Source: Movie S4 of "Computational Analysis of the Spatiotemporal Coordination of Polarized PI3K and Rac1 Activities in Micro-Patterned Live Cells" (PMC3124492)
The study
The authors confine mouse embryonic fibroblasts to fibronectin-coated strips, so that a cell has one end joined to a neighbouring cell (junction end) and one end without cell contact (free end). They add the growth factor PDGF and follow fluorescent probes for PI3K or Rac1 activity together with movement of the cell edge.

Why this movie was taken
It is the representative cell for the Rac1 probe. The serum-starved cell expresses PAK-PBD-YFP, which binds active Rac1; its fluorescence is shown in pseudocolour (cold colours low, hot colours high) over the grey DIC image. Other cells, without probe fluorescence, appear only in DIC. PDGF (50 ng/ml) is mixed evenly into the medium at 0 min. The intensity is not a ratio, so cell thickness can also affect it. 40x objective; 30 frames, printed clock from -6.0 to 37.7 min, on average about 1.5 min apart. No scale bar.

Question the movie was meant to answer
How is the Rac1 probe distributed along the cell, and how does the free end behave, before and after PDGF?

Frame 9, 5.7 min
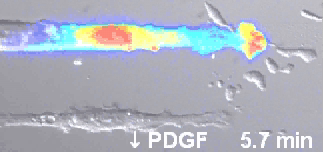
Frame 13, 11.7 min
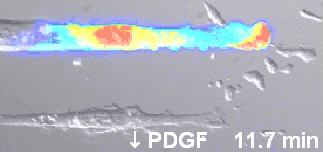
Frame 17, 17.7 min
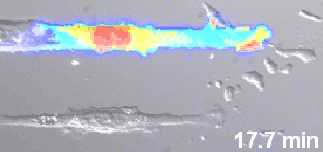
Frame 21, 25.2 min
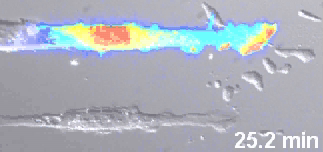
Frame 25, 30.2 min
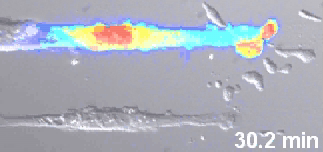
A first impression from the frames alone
The quiet junction end is remodelled: the probe boundary changes from a slanted wedge to a blunt front as a junction landmark shifts toward the neighbour. Seen: until about 5.7 min the signal toward the neighbour tapers as an oblique wedge, reaching farthest along one flank, and a pale DIC feature beside it hardly moves. From about 8.7 to 25 min this feature shifts toward the neighbour by roughly half the length of the body maximum. Over the same period the higher body signal spreads in that direction, and the intermediate signal ends in a steeper, nearly transverse boundary. The central body maximum stays in place, so whole-field drift explains this poorly. Inference: the contact or overlap may be rearranging, for example by the neighbour withdrawing an overlapping edge or cytoplasm redistributing toward the junction. This goes beyond the notes' 'junction stays low': the tapering flank loses signal while the other flank gains ground. A geometric change at the junction could therefore be mistaken for a local fall in Rac1 activity.

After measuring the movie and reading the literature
A fibroblast's contact end changes shape after PDGF
In one labelled fibroblast, after growth factor was added, a bright feature at its contact with a neighbour slid about 19 pixels toward that neighbour while the cell's slanted end became blunt; whether the growth factor caused this was not tested.

What is missing comes first: no mock-treated movie, no membrane marker and no raw fluorescence. PDGF as cause, the owner of the pale feature and any true fall in Rac1 activity are therefore untested. The description below concerns one cell.

The labelled fibroblast is joined to a neighbour at its left end, which the paper calls stable. Fixed debris drifts about 5.5 px. With that removed, a pale DIC feature at the junction lies near x = 50 px through frame 9 and near 31 px from frame 21. A late start, about 2-9.5 min after PDGF, fits better than steady motion, but slower movement precedes it. A second tracker gives the same 19 px against about 4 px for the neighbour's interior and almost none net for the labelled body. The feature leaves cyan-level signal and a dim gap opens behind it.

The two flanks behave differently. The lower tongue recedes, and still does when DIC-bright pixels are excluded. The midline hardly moves. The upper flank advances 8 px at cyan level and 14 px at yellow level, then largely returns. The blunt end thus comes mainly from loss of the tongue; 'the other flank gains ground' is true only for a while. The final lower-flank step begins at a dark frame and part of the early loss crosses a refocus, so those parts are weaker.

I prefer local sliding of overlapping edges (about 55%). A carried inclusion or an internal thickness shift remains possible. Withdrawal of the whole neighbour is not supported.

This form repeats in 0 of 2 other movies. Movie S1 goes from a nearly straight front to a notch beside an intruding neighbour. Movie S3's front recedes, partly before PDGF, then advances on all flanks. Junction ends move in all three movies, but without a common direction, which argues against a stereotyped PDGF response.

The paper does not describe this. It averages across width, Fig 3A shows only a low junction end, and Figs 4, 5 and S4 treat the free end. Figs 1A and S2 show uneven junction ends without comment on change. In my width averages the effect is modest, so the warning about misreading geometry as activity is fair in principle and small here. Contacts on lines that separate, adhere or slide past are known, as is low Rac1 at contacts. What is left is one flank-resolved example and a caution.

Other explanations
1. Drift, focus or display. For: about 5.5 px drift in the same direction, refocus at frame 5 to 6 (lower cyan fraction drops across it), dark frame 26. Against: drift removed; neither glitch coincides with landmark motion; opposite flank changes; loss persists without washed pixels. 5% for the main effect; more for the last lower-flank step.
2. A bleb, vesicle or refractile inclusion moving along or inside the contact. For: compact, trackable throughout, moves relative to both bodies. Against: its path coincides in time with the boundary change, only circumstantial. 25%.
3. Cytoplasm or thickness shift within the labelled cell. For: reversible upper yellow swing, non-ratio probe. Against: does not by itself carry a DIC feature out of the labelled zone. 15% alone; may contribute.
4. Local fall of active Rac1 on the lower flank: cannot be separated from thinning or withdrawal here; no specific evidence. It could coexist with any of the above.
5. Spontaneous, PDGF-independent remodelling (a cause, compatible with 1-4): not excluded; S3's front moved before PDGF.

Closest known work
Nearest: PMC3773336 (passages read). Neural crest cells meeting on fibronectin lines separate, adhere or walk past. Same: one-dimensional contacts rearrange. Differs: collisions of migrating cells, no flank-resolved probe boundary, no PDGF step. Left as new: only the flank-resolved description of one established MEF contact after PDGF.
PMC2913244 (passages read): N-cadherin contacts keep Rac1 low; blocking it gives overlaps and more Rac1 at contacts (FRET). Differs: Xenopus, Sdf1, no moving geometry of an established end.
PMC5536867 (passages read): PDGF-A signalling promotes separation after contact through N-cadherin levels; neural crest, not an acute 10 min response.
PMC5161303 (abstract only): model with reversal, sticking, walking past.
PMC3124492 (opened): the source.

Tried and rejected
Drift (removed; 19 px remains). A constant slide from the first frame (hinge preferred, BIC 41.7 vs 55.8-58.1). Whole-neighbour withdrawal (about 4 px). DIC highlight wash as the sole cause of lower-flank loss (loss persists without washed pixels). Lasting upper-flank advance (returns). A large effect on width averages: hue-derived mean at x 40-50 goes 0.12 to 0.08, at x 70-80 0.34 to 0.38, while the lower flank alone falls 0.22 to 0.08 at x 40-50; hue is not linear in intensity. Failed measurements, not used: registration of S1 in a check (template did not follow the field jump near frame 8, so its row bands are wrong; a check from frame 9 is used, unregistered) and the upper dark edge.

